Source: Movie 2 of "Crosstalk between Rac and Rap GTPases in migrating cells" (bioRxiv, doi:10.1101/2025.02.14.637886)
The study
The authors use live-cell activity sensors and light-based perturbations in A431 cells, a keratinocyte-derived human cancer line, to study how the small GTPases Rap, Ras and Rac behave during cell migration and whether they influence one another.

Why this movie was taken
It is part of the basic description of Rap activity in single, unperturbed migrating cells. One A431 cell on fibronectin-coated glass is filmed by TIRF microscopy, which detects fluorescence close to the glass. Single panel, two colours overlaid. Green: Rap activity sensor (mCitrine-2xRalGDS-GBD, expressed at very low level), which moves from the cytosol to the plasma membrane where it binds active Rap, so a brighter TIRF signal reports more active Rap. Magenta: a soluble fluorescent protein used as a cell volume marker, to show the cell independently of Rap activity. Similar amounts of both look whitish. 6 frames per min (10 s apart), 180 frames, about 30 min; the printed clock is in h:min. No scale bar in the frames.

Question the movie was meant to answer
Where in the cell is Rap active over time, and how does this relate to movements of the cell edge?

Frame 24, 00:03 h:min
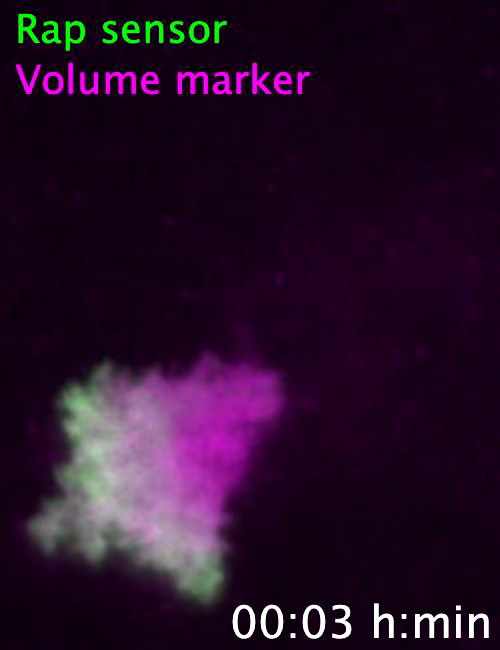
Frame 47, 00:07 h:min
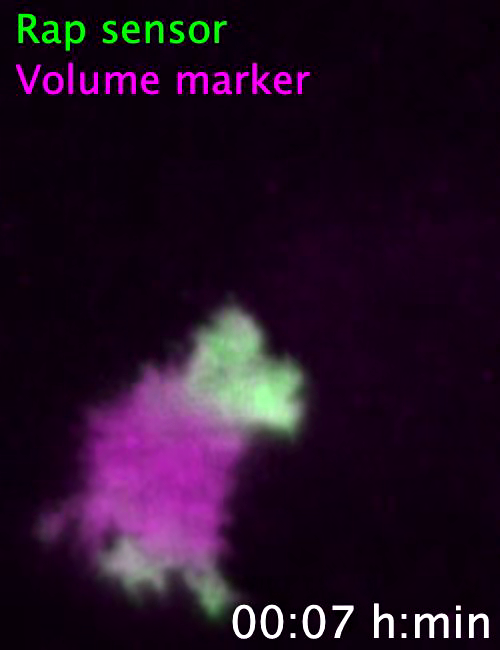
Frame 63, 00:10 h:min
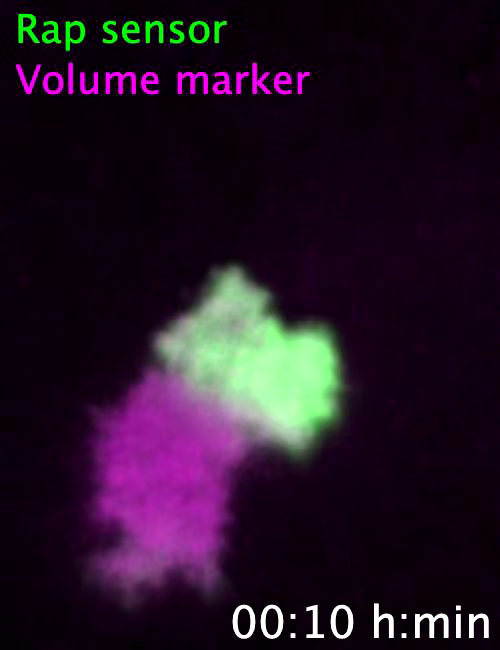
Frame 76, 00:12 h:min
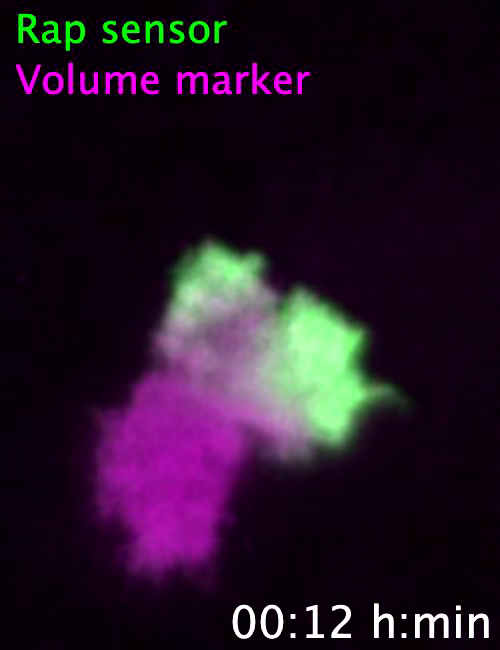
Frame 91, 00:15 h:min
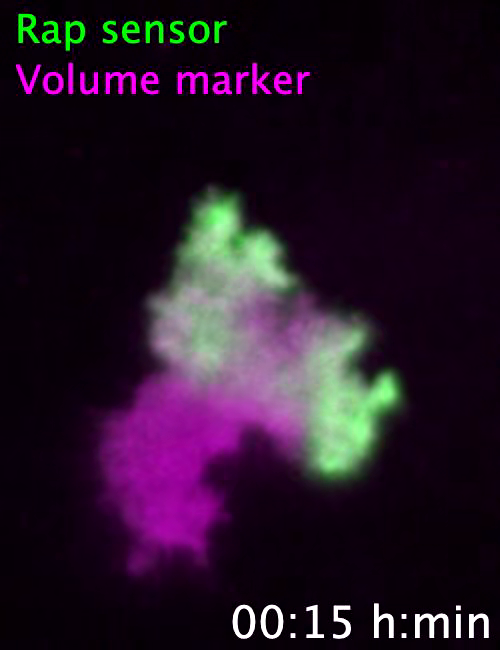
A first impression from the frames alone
Thin Rap-poor spikes mark the sites where Rap-active lobes later form. Frames: three thin spikes precede Rap-active lobes at the same sites. One points sideways from the Rap-poor corner at about frames 6-21, and that corner later becomes the side lobe. A faint volume-marker-only spike above the same end stays in nearly the same place from about frame 11-16 to 36. Its far end swells into a blob joined by a narrow neck at frame 41, and it is a Rap-rich lobe by frame 47. A third spike leaves the side lobe at frames 67-77, thickens into a sensor-rich knob by 87-91 and a lobelet by 98-108. The second spike marks its site roughly four minutes before strong Rap activity. Inference: a spike may test or anchor a site, and its tip may then spread and recruit Rap activation, so adhesion would come first and Rap second. The notes treat these spikes as separate local details, not as a repeated sequence.

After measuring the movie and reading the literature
Spikes precede lobes, but Rap-poor label unproven
In one cell, three thin spikes stood near places where lobes later spread, but one carried Rap sensor throughout and the other two were too dim for the film to show whether they lacked it, so the film does not show that spikes come first and Rap second.

The tests this claim needs come first. An adhesion marker, a membrane marker and many cells cannot be had from these files. A count of spikes against other margin sites was run and was inconclusive: 3/12, 3/6 and 2/5 spikes became Rap lobes, against 0.18, 0.48 and 0.49 at nearby sites; the detector did not record spike 3. A floor-corrected timing test was run and did not settle the order of Rap.

The spikes themselves are real, in one cell. Spike 1 points sideways from the old rear corner at about frames 6-21. It has nearly gone by 24-26, as the corner edge pulls back before advancing again. Spike 2 is the best case, 1 of 3. It stays in place from about frame 10, widens into a necked blob and is part of a bright lobe by frame 47. Spike 3 carries sensor as it extends from a lobe already strongly green, so "Rap-poor" is wrong for it.

For spikes 1 and 2 the lack of green is weak evidence. Green background is clipped to zero and magenta is not. In the control cell of Movie 3, whose sensor should not report Rap, pixels as dim as spike 2 also lose nearly all green.

Raw green appears in the attached corner first: 9 at frame 14, 50 at frame 30, 134 at frame 40. At the spike-2 tip it is about zero until frame 28 and 54 at frame 40. The interior rise is secure. The delay at the tip is not: if 20-30 green units were clipped, the tip's ratio at frame 30 would match or exceed the interior's; if 0-10 were clipped, it would be lower. In two Movie 3 lobes the inner position stayed nearly flat or fell while outer positions rose, so the interior-first picture holds in only 1 of 3 lobes measured. Both of those lobes grew from projections that already carried green.

The paper does not discuss spikes. It does report Rap signal before protrusion, and Fig. 1e shows this cell's finished lobes. Lamellipodia overrunning earlier filopodia are already described, and a Rap1 effector complex has been seen at filopodial tips.

I conclude that thin protrusions were seen where lobes later spread, as is known elsewhere, and that "adhesion first, Rap second" is not supported. Cause and mechanism are untested. Raw camera data, with the green floor intact, would decide whether spike 2 was truly low in Rap.

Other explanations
(a) First reader: the spike adheres first and triggers Rap there. About 10%. For: spike 2 precedes its lobe; floor-corrected tip ratio can equal the interior at frame 30. Against: spike 3 was Rap-positive, spike 1 was nearly gone before green arrived, interior green rose by frames 16-22; no adhesion marker.
(b) A spike guides where a protrusion lands without starting Rap. About 30%, overlaps the best explanation. For: spike-2 site turns green earlier than places beside it. Against or undecided: unbiased counts 3/12, 3/6 and 2/5 against nearby controls 0.18, 0.48 and 0.49, so no reliable enrichment.
(c) Spike 2 is an overhanging fold settling into the TIRF field. About 35% for that spike. For: gradual brightening in place, distal blob over a faint neck. Against: thin at first. Needs wide-field images.
(d) True low Rap in spike 2. About 25%. For: uncorrected tip ratio 0.24 against 0.46 at the base in frame 34. Against: difference disappears with a 20-30 unit floor.
(e) Compression noise: rejected; structures persist over many frames.

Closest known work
Nearest: PMC4167701 (opened, passages read): in fibroblasts on fibronectin a filopodium makes tip contact and the lamellipodium then advances along its shaft and overruns it. Same: thin protrusion first, sheet later. Differs: integrin imaged, not Rap; other cell type. Left as new: only how Rap activity behaves during this step, which this film cannot resolve.
PMC4589889 (opened, passages read): complex of Rap1 effector RIAM, talin and integrin at tips of filopodia and lamellipodia; supports protrusion. Same: ties the Rap pathway to finger-like protrusions. Differs: Rap activity not imaged.
PMC5651867 (abstract only): integrin and vinculin gather at the edge before myosin-X filopodia.
PMC10724141 (abstract only): same group's Rac/Rho work on protrusion cycles.
No paper found in searches 22, 23 and 33 follows Rap activity through spike-to-lobe conversion.

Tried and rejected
My own first reading, that Rap demonstrably starts inside and reaches spikes last, was withdrawn: floor correction makes the order undecided and neither Movie 3 lobe repeats it. First spike detector scored fragments and missed the clear Movie 3 projection; its figures (main film 0.22 against 0.17 for controls; Movie 3 0 of 14 against 0.02) are not used. Second detector finds spikes 1 and 2 at some settings but fails to record spike 3 in frames 67-77, so enrichment is untested. Edge regressions for the floor gave inconsistent intercepts (-32 to +29), so a range was tried instead. Saturation before frame 50 is negligible in the sampled frames. No splice seen in frame differences.

